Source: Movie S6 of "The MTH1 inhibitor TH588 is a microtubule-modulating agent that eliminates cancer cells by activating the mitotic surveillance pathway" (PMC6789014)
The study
TH588 was developed as an inhibitor of the enzyme MTH1 and is toxic to many human cancer cell lines, but how it acts is disputed. The authors use H460 human lung cancer cells to look for its mechanism, with a CRISPR screen, fixed-cell staining and live imaging.

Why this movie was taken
It accompanies movies of the microtubule plus-end marker EB1-GFP and looks at the microtubules themselves. An unsynchronized single living cell expresses GFP-tubulin (green), which labels microtubules. It is filmed before and after addition of 4 µM TH588, on an LSM 880 Airyscan microscope, with 2 s between images. The file opens with a title card ("Live cell imaging, Microtubule dynamics, Tubulin-GFP"). The before and after parts are probably shown one after the other, but this is not certain from the frames seen. The cell line is not restated for this movie; H460 is assumed. No scale bar or clock is seen in the sampled frames, and total duration is not stated.

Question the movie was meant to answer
How do the microtubules look and behave before TH588 is added and after, and is there any difference in their movement or density?

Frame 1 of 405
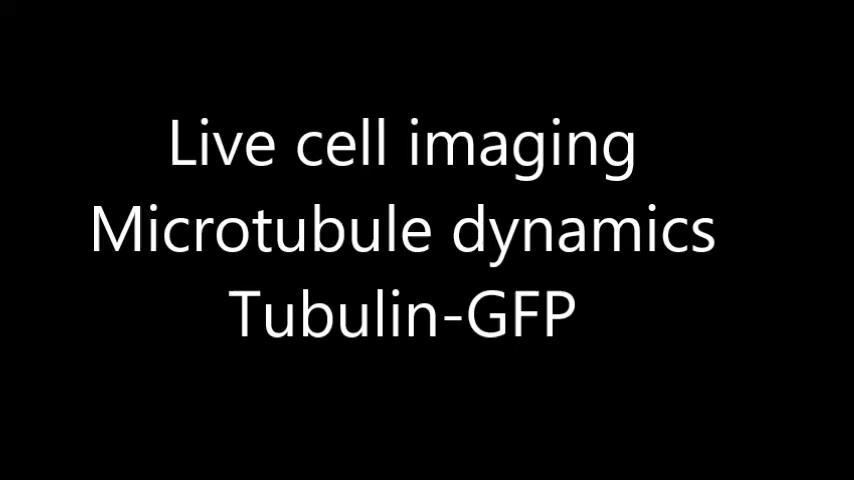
The system is the microtubule network of a single living human lung cancer cell, presumably H460. Each microtubule is a hollow polymer of alpha/beta-tubulin dimers. In interphase cells, most minus ends are typically held near the centrosome or Golgi while plus ends explore the periphery. GTP-tubulin adds at the plus end and hydrolyses its GTP after incorporation. While a GTP cap survives, the tip grows; when the cap is lost, the tip shrinks rapidly until it is rescued or disappears. This dynamic instability lets the cell remodel its transport tracks and, in mitosis, build a spindle.

GFP-tubulin labels the whole polymer as well as unassembled dimers, so it can report growth, shortening, bending and polymer density, whereas EB1-GFP marks only growing tips. Images 2 s apart should resolve individual growth and shrinkage episodes. The test is whether 4 µM TH588 changes this behaviour. If the drug acted only through MTH1, which clears oxidized nucleotides, little immediate change would be expected; a direct effect on tubulin could quickly slow the tips or thin the network.

The cell's state is still unknown, because the movie opens on a title card naming tubulin-GFP, with no cell, cell-cycle stage or untreated baseline yet visible.

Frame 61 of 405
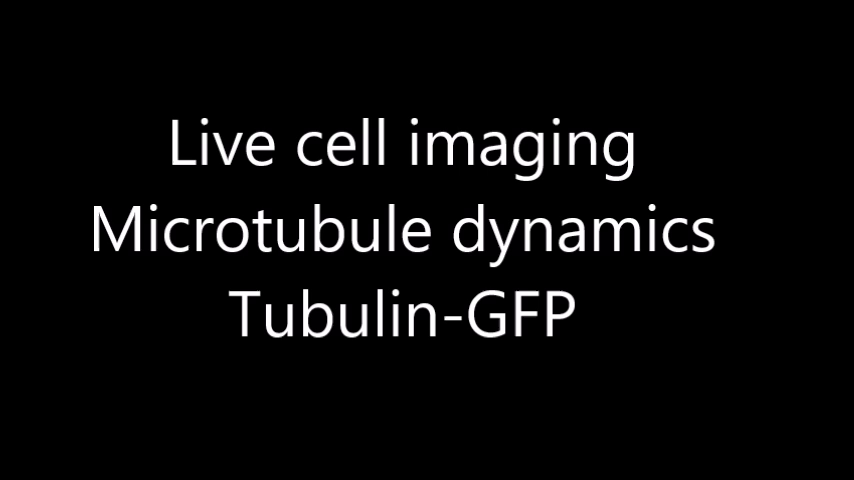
The cell and its microtubules have not yet appeared: the title card is still up at frame 61, so this interval says nothing about tubulin assembly, network density or the response to TH588. These 60 frames are also not 120 s of cell time, because the 2 s interval applies only to the recorded images, and any timing of the drug response has to start from the first image of the cell.

The untreated baseline will matter most when it comes. It should show whether the cell is in interphase or mitosis, and how readily its microtubule ends grow, shorten and bend before the drug. Without that, a sparse or quiet network after TH588 could not be told apart from a cell that began that way, or from GFP-tubulin bleaching during imaging.

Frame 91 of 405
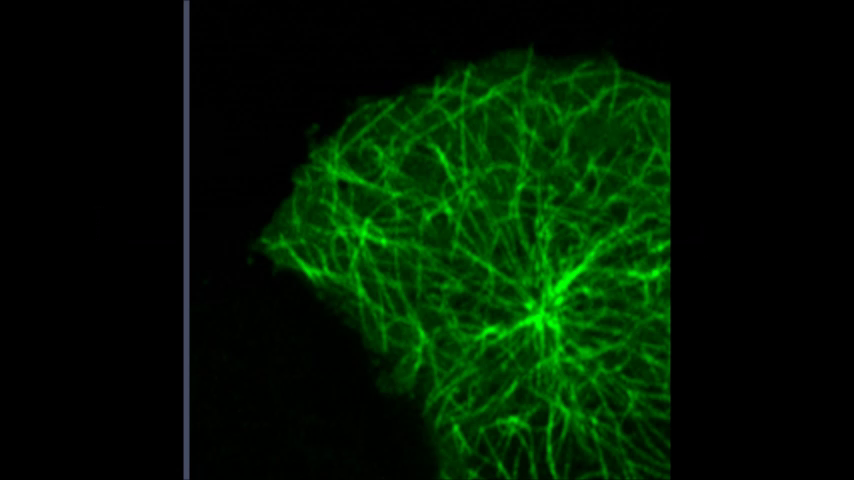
The cell is in interphase, with a dense microtubule array radiating from one organizing centre. Filaments converge on a single bright focus, almost certainly the centrosome, where gamma-tubulin complexes would nucleate microtubules and hold their minus ends. The cell is flat and spread, and the array is not a bipolar spindle, so this is not a mitotic cell. Brighter strands near the focus are probably several microtubules running close together.

Toward the cell margin the network becomes a criss-cross of single, often curved filaments, some reaching the edge and others running along it. Their bends suggest that the polymers are pushed by growth against the cortex or pulled by motors. Fainter signal between them probably includes unassembled GFP-tubulin, the pool that feeds growth, plus out-of-focus polymer.

This is presumably the untreated baseline, though the image carries no label. It sets the starting density, but one image cannot show growth or shrinkage.

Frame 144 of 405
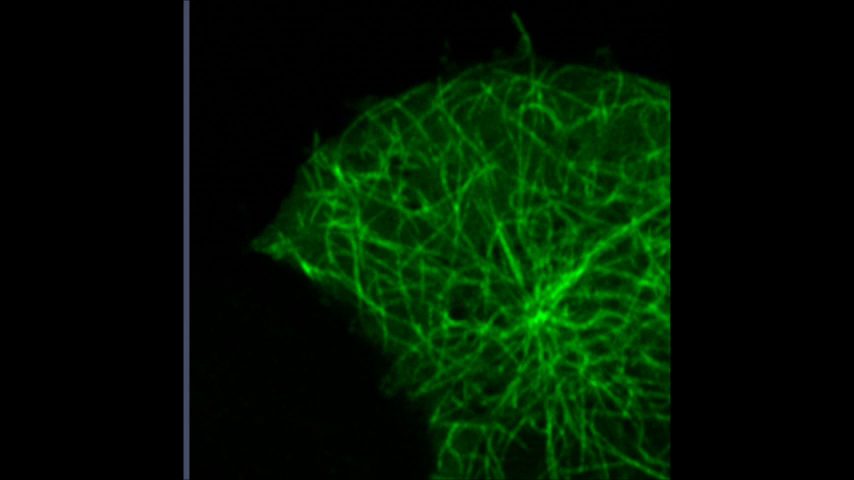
The microtubule network is being rebuilt continuously while its anchor holds still. The centrosomal focus barely moves, yet by now few of the outer filaments can be matched to those in the earlier image. Curved and looped polymers in the mid-cytoplasm form, shift and straighten out, as expected if plus ends are growing and shrinking while motors and compression bend the shafts. A straight, bright strand, probably a small bundle, now stands just outside the centrosome.

At the margin, microtubules enter thin projections beyond the cell body. One at the far edge lengthens over the later part of the interval, while another near the pointed corner extends and then largely withdraws. The edge between them draws in slightly, so these may be retraction fibres or filopodia that microtubules invade, rather than membrane pushed out by the polymer.

Polymer density stays broadly similar; slight dimming could be bleaching. If this is the untreated segment, as presumed, the baseline is highly dynamic.

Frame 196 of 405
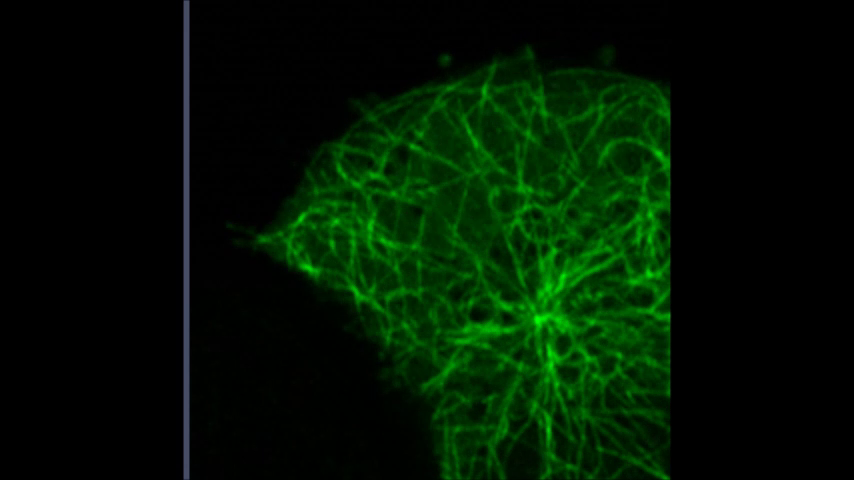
The microtubule array keeps turning over around a fixed centrosome, and its internal architecture loosens. The thick strand running outward from the centrosome splays into several separate filaments, confirming that it was a group of microtubules. The short straight bundle beside it also separates into thinner strands and is largely gone by the end. Further out, polymers curl into loops and arcs, probably because growing or motor-driven filaments buckle against obstacles. Some curve around dark round spaces that may be vesicles or vacuoles.

The long projection at the far edge first kinks, then swings sideways and finally withdraws to a stub. That flexibility argues against an anchored retraction fibre. Its microtubule may have depolymerized or been pulled back with the membrane, which is unlabelled. Meanwhile, thin extensions advance from the pointed corner.

Polymer between centrosome and upper margin looks somewhat sparser, but the change is gradual and bleaching or focus could contribute. No drug addition is marked, and plentiful remodelling shows that the microtubules remain dynamic.

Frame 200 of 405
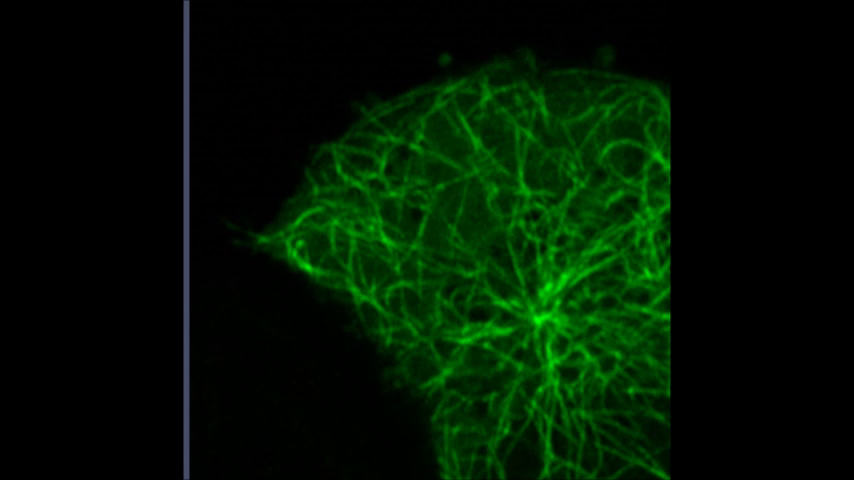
The microtubule array takes one more ordinary step of its turnover, with the centrosome fixed. The cell picture is held for three or four movie frames at a time, so the abrupt change at frame 200 is the next recorded image, about 2 s later by the stated interval. The change is no larger than between other consecutive images of this record. No drug addition or pause is needed to explain it.

Within this step the hooked filament above the centrosome loses its curl, a filament that ran to the upper margin fades, and the bent polymer just inside the pointed corner closes into a small bright loop. Shrinkage could remove the marginal filament, and bending by motors or growth probably forms the loop, though focus changes could hide or reveal short segments.

The large arc, the strands beside the centrosome and the thin extensions at the pointed corner stay recognisable. Polymer remains dense and its brightness does not rise, so there is no sign of fluorescence recovery. A network in which many filaments shift visibly within a couple of seconds is highly dynamic.

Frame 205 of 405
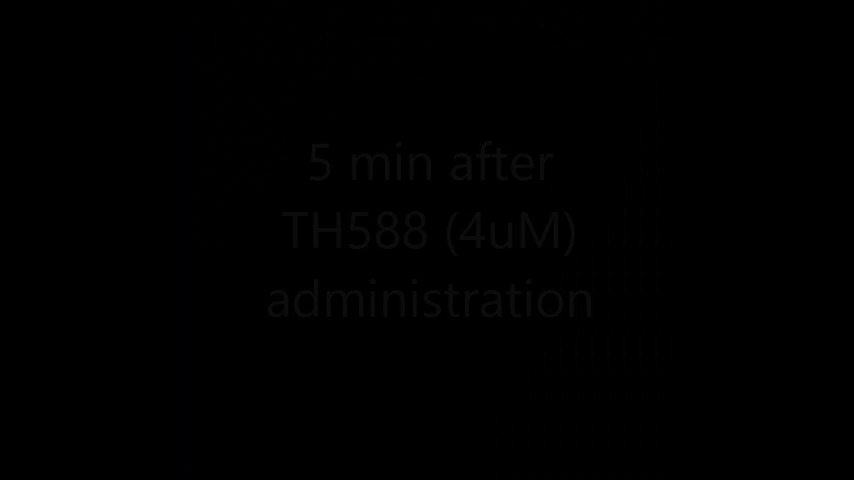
The cell's untreated record ends here: a caption announces images from 5 min after 4 µM TH588, so the dynamic array seen so far is most likely the baseline. That record holds 30 images, about 1 min of cell time at the stated 2 s interval.

In its last image the cell keeps its centrosomal aster, radiating bundles and looped peripheral filaments, and the picture then cuts to black without a fade. Across the whole baseline the GFP-tubulin signal fell by about 16%, smoothly, as bleaching would do. The pace of remodelling was the same in the first and second halves, so light exposure did not visibly slow the microtubules over that minute.

The drug's first 5 min are not shown. Known tubulin-binding drugs can alter plus-end dynamics within minutes, so a direct effect could already be established. If the same cell returns, fewer filaments would suggest net depolymerization; persistent filaments with little growth or shrinkage would suggest suppressed dynamics.

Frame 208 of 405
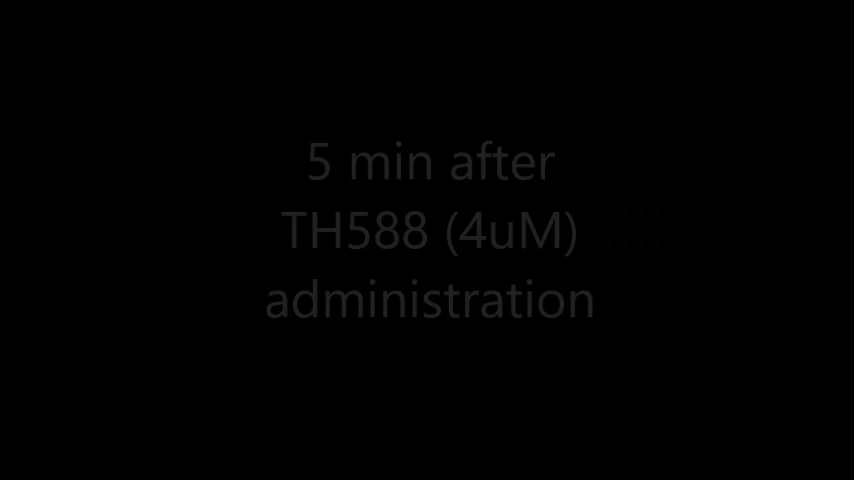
The cell is still out of view behind the caption announcing 5 min after 4 µM TH588, so these frames add nothing about tubulin assembly, and the treated microtubules have yet to be seen. The interval counts as no cell time either.

The caption does set how the next images should be read. Dynamic interphase microtubules typically turn over within minutes, so after 5 min many of the baseline filaments would have been replaced even without drug. A changed filament pattern will therefore not be evidence of TH588 action by itself. More telling would be how the ends behave from one treated image to the next, and whether the outer cytoplasm and thin projections still gain and lose microtubules as they did before. With no vehicle control seen so far, effects of light exposure or the addition itself would remain possible alternatives.

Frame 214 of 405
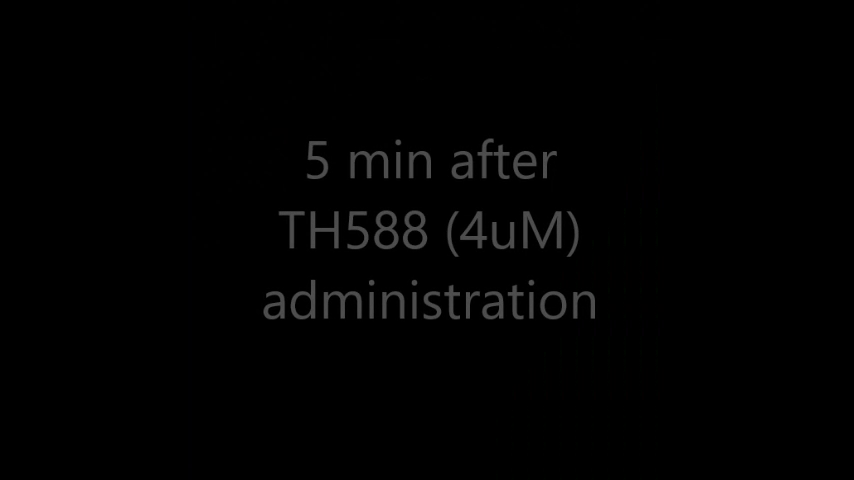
The treated cell has still not appeared: only the caption stands here, so its microtubules can be called neither slowed nor unaffected, and no cell time can be read from these frames.

When the cell returns, two kinds of drug action should look different. If TH588 acted like high-dose colchicine-site drugs, which block assembly by binding tubulin, the outer cytoplasm would probably thin first, leaving short or more stable filaments near the centrosome and a brighter diffuse haze of free GFP-tubulin. At lower doses such drugs are known to suppress growth and shrinkage while leaving much of the polymer in place; the array could then look normal in any single image yet stay nearly the same from one to the next. An unchanged pace of remodelling would argue against a strong, early effect on interphase microtubules at this dose.

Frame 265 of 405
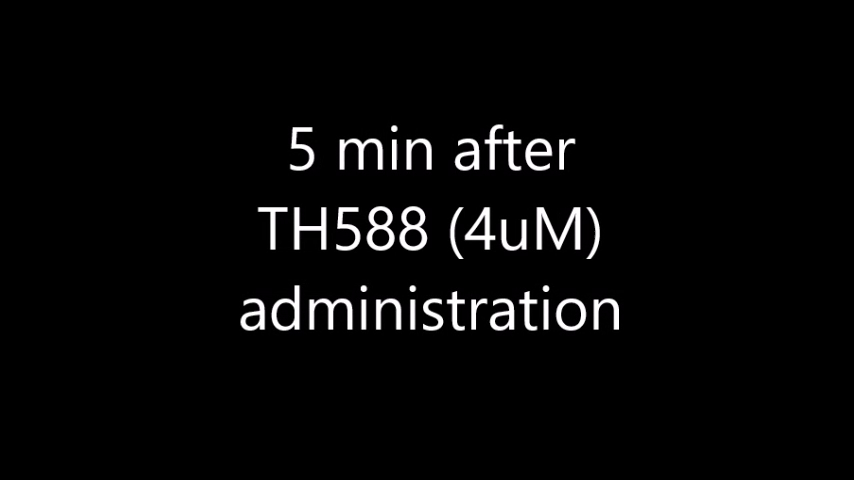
The treated cell remains hidden behind the caption, so its microtubules still cannot be compared with the baseline, and these frames represent no elapsed time in the cell.

When the array returns, the centrosome will be the first thing to check. In the baseline it stayed put while the outer filaments turned over, so it should be the best landmark for deciding whether this is the same cell in the same focal plane. Movement also needs care: motors and cytoplasmic flow can bend and slide a microtubule whose tip neither grows nor shrinks. Filaments that still wriggle after TH588 would therefore not prove that tubulin exchange continues, whereas tips that advance or retreat along their own axis would be stronger evidence.

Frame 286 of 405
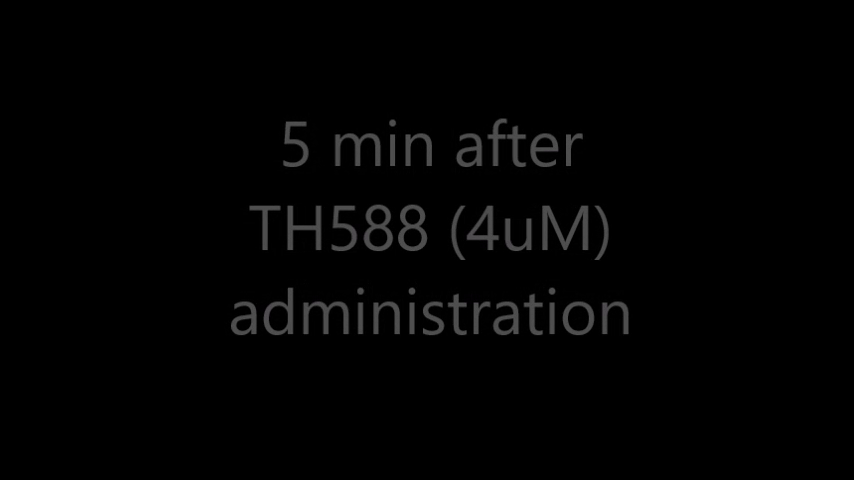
The treated cell has not yet come into view: the caption is only now fading out, so this interval still shows nothing of its microtubules and counts as no cell time.

Because the treated record should begin next, its first images may be shown through a fade-in, and low GFP-tubulin signal in them should not be taken for lost polymer. Density is best judged once brightness has settled, and by counting filaments in the outer cytoplasm rather than by overall signal, since GFP-tubulin fluoresces whether or not it is assembled. If microtubules had come apart, their subunits would join the diffuse pool, so filaments would become fewer while the haze between them rose. Bleaching would instead dim filaments and haze together and leave the array's layout and its pace of remodelling largely intact.

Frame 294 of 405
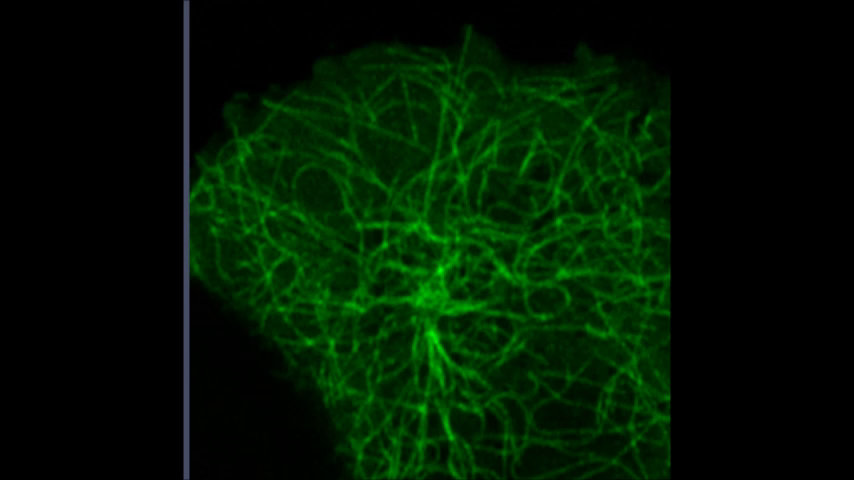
Five minutes into 4 µM TH588, the cell still holds a dense interphase microtubule array, so the drug has not caused wholesale depolymerization. Filaments converge on a bright centrosomal focus, thick strands splay out from it, and long single microtubules still reach the periphery. One enters a thin projection at the upper margin. The concave edge and the position of the centrosome match the baseline, so this is probably the same cell, but the field has shifted: the pointed corner now lies outside it, and cytoplasm on the opposite side has come into view.

The outer cytoplasm has not been cleared, as would be expected if TH588 acted like a high dose of colchicine. Filaments cover about as much of the outer cytoplasm as before, and the haze between them is not brighter relative to the cell as a whole. Many microtubules curve into arcs and near-complete loops, but the untreated cell had these too, so they are not a drug signature. Low bumps along the upper margin hold diffuse signal with few filaments; small rounded knobs were already present there late in the baseline.

Preserved polymer fits either no effect on microtubules or suppressed dynamics. This first treated image cannot separate them.

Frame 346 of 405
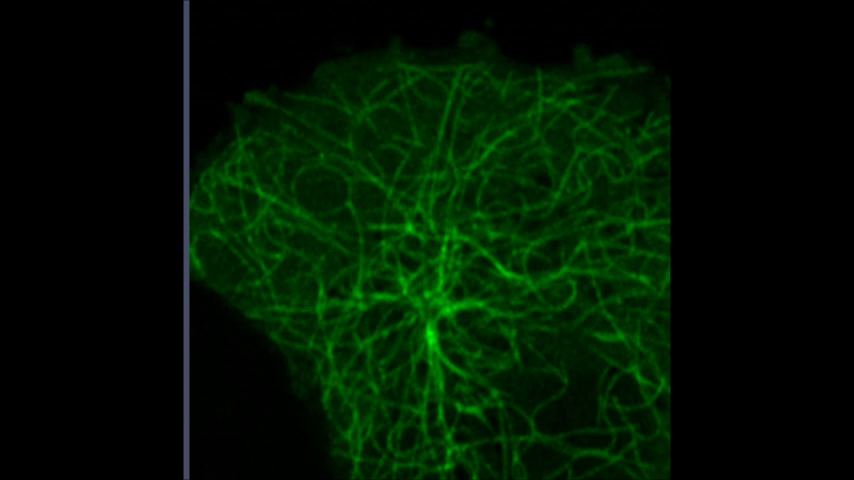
The microtubules are still being remodelled in 4 µM TH588, so the drug has not frozen the array, but filaments last longer in place than before. Over 16 s at the stated interval, the filament pattern keeps a correlation of about 0.60 with itself, against about 0.54 in the baseline. From one image to the next the two records change equally, so the difference lies in how long filaments persist, as partly suppressed tip dynamics would produce.

Beside the centrosome, a ring of curved filaments sharpens, then opens and partly disperses, while an oval loop farther out ends as an open hook. In the thin projection at the upper margin, a microtubule persists for about the first 20 s, then withdraws and leaves a rounded, filament-poor bump. This is probably depolymerization, though retrograde pulling could look similar.

Other polymers last throughout: the wavy bundle beside the centrosome and the round loop in the outer cytoplasm keep their place and shape, perhaps because they are bundled or more stable.

The cytoplasm beyond the dispersing loops loses filaments and darkens without an obvious rise in haze, so local loss, displacement or a focus shift all remain possible. Most of the network stays dense.

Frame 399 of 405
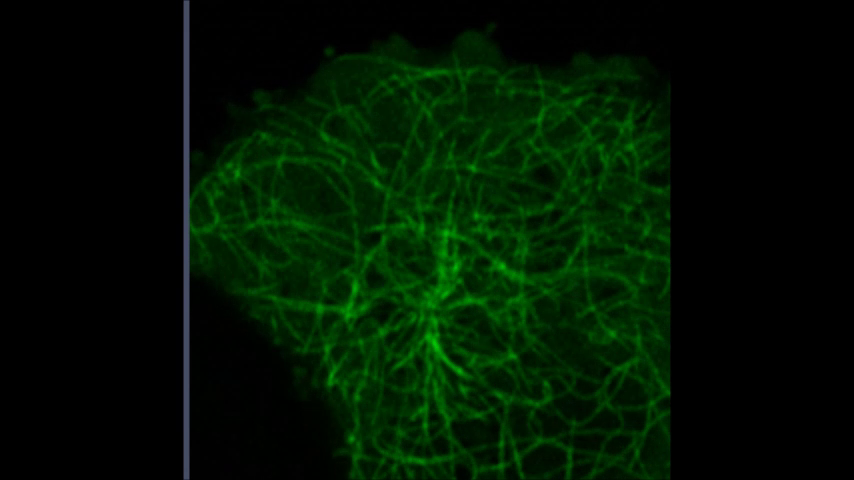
The microtubule network keeps turning over in TH588, and polymer returns where it had been lost, so assembly is not blocked. The dark, filament-poor region beyond the centrosome is crossed by a mesh of filaments by the end; its earlier darkening was therefore not lasting loss, though focus or sliding may have contributed. The long pair running from the centrosomal area to the upper margin disappears, and a microtubule briefly enters a projection at that margin before a curved filament takes its place along the edge.

The outer loop I called possibly stable opens and gives way to a broad arc, and the wavy bundle shortens to a bright segment, then fades. Both were only transiently persistent.

The centrosome stays in place and some of its bundles splay into thinner strands. The aster dims hardly more than the rest of the array, so its fading is mostly bleaching. The largest rounded bump at the margin enlarges by roughly a sixth, possibly as a small bleb, with mostly diffuse signal inside.

TH588 neither freezes nor depolymerizes the array, but remodelling stays slower than in the baseline: over 16 s the filament pattern again keeps a correlation of about 0.61, against 0.55. Tip growth and whole-filament movement both feed this measure, so it does not show which has slowed.

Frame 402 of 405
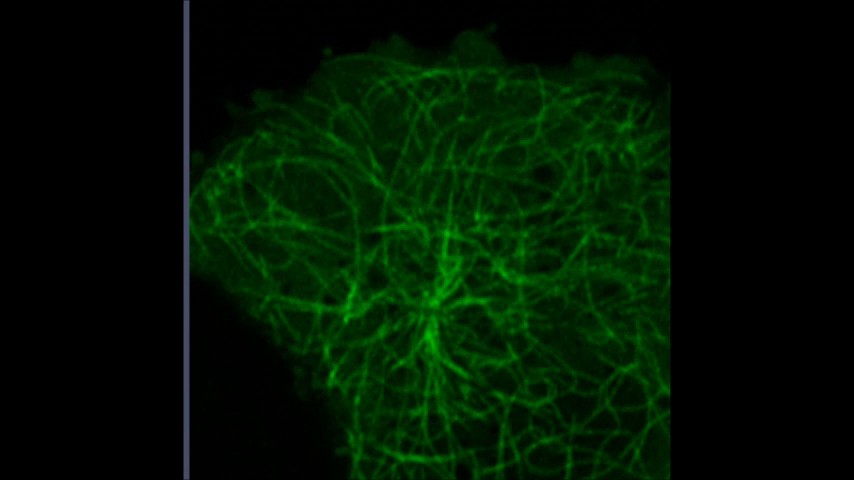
The treated array makes one more ordinary step of remodelling while the centrosome stays anchored. As in the baseline, each recorded image is held for several movie frames, so the sudden change here is simply the next image, about 2 s later by the stated interval, and no larger than other consecutive changes in this record. It is neither a burst of remodelling nor a cut.

In this step the strands just above the centrosome draw together from a broader mesh into a tighter bundle, and curved filaments elsewhere shift slightly, probably through bending, sliding or growth of existing polymers; one step cannot say which. The broad outer arc and the rounded marginal bumps barely change, as expected over so short a time.

Filaments remain dense out to the margin, with no clear rise in haze, so TH588 still shows no net depolymerization about 1 min into the treated record. A single step also says little about drug action, because consecutive images differ about equally before and after TH588; the slower remodelling appears only over longer spans.

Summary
In this interphase cell, presumably H460, microtubules radiate from a bright focus, almost certainly the centrosome. Plus ends normally grow and shrink by GTP-driven dynamic instability, while motors and compression bend the shafts. Before TH588 (frames 91–203), the centrosome stayed anchored as outer filaments were replaced, bundles splayed and loops formed. Microtubules entered thin marginal projections; one projection lengthened, kinked and withdrew to a stub by frame 196.

The caption places the next record 5 min after 4 µM TH588, so the earliest response is unseen. From frame 294 to the end, what looks like the same cell, in a shifted field, still had a dense array. Loops opened (by frame 346), a filament-poor region refilled (by 399), and marginal microtubules came and went, but the filament pattern lasted longer than before. Each part holds 30 images, about 1 min at the stated 2 s interval. Each image is held for three or four movie frames, so the steps at frames 200 and 402 are ordinary image changes. Signal fell about 15% within each part, mostly by bleaching.

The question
Density shows no clear difference. Filaments cover about 28% of the outer cytoplasm before and after, reach the margin in both, and the diffuse haze does not rise. TH588 therefore caused no wholesale depolymerization and no complete freezing in this cell.

Movement is moderately slower. The filament pattern falls to half its self-correlation in about 14 s before the drug and 19 s after, and to 0.4 in about 23 s and 33 s. Consecutive images change equally, so filaments persist longer rather than jitter less. The slowing is clearest around the centrosome and is not explained by dimming or noise, but it comes from one cell with a shifted field and no tubulin vehicle control, and bending and sliding contribute.

The companion EB1 movies support a direct effect on growing tips. In one TH588-treated cell, tracked comets slowed about threefold (roughly 0.5 to 0.16 µm/s if images are also 2 s apart) and became shorter and fainter; in one DMSO cell, speed held at about 0.3 µm/s. In U2OS cells 5 µM TH588 also shortened comet lifetime and slowed growth, and the drug binds the colchicine site of tubulin (PMC8657032). The best reading is suppressed dynamics with polymer preserved; the remodelling that remains is probably in part bending and sliding.

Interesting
First, rounded, filament-poor bumps become prominent on the upper margin in the treated record (294, 402). Small knobs were already there late in the baseline (196, 200), and the pointed corner is outside the treated field, so a drug-induced change of shape is not established. They may be small blebs; in endothelial cells, a microtubule-depolymerizing drug causes blebbing through GEF-H1, Rho and ROCK (PMC7339229). I am confident of the bumps, not their cause. Membrane and myosin markers, vehicle controls and ROCK inhibition would test it.

Second, many microtubules form loops and arcs both before and after the drug (196, 294, 402). In LLC-PK1 cells, dynein bends microtubules by pushing them against transient pinning points (PMC4790857); growth against obstacles is another possibility. I am confident of the loops, not the mechanism. Dynein or kinesin-1 inhibition with curvature measurements would help.

Third, some microtubules curve around dark round spaces near the centrosome (196), perhaps vesicles or vacuoles displacing the array. My confidence is low to moderate; endolysosomal dyes imaged alongside tubulin would show what they are.

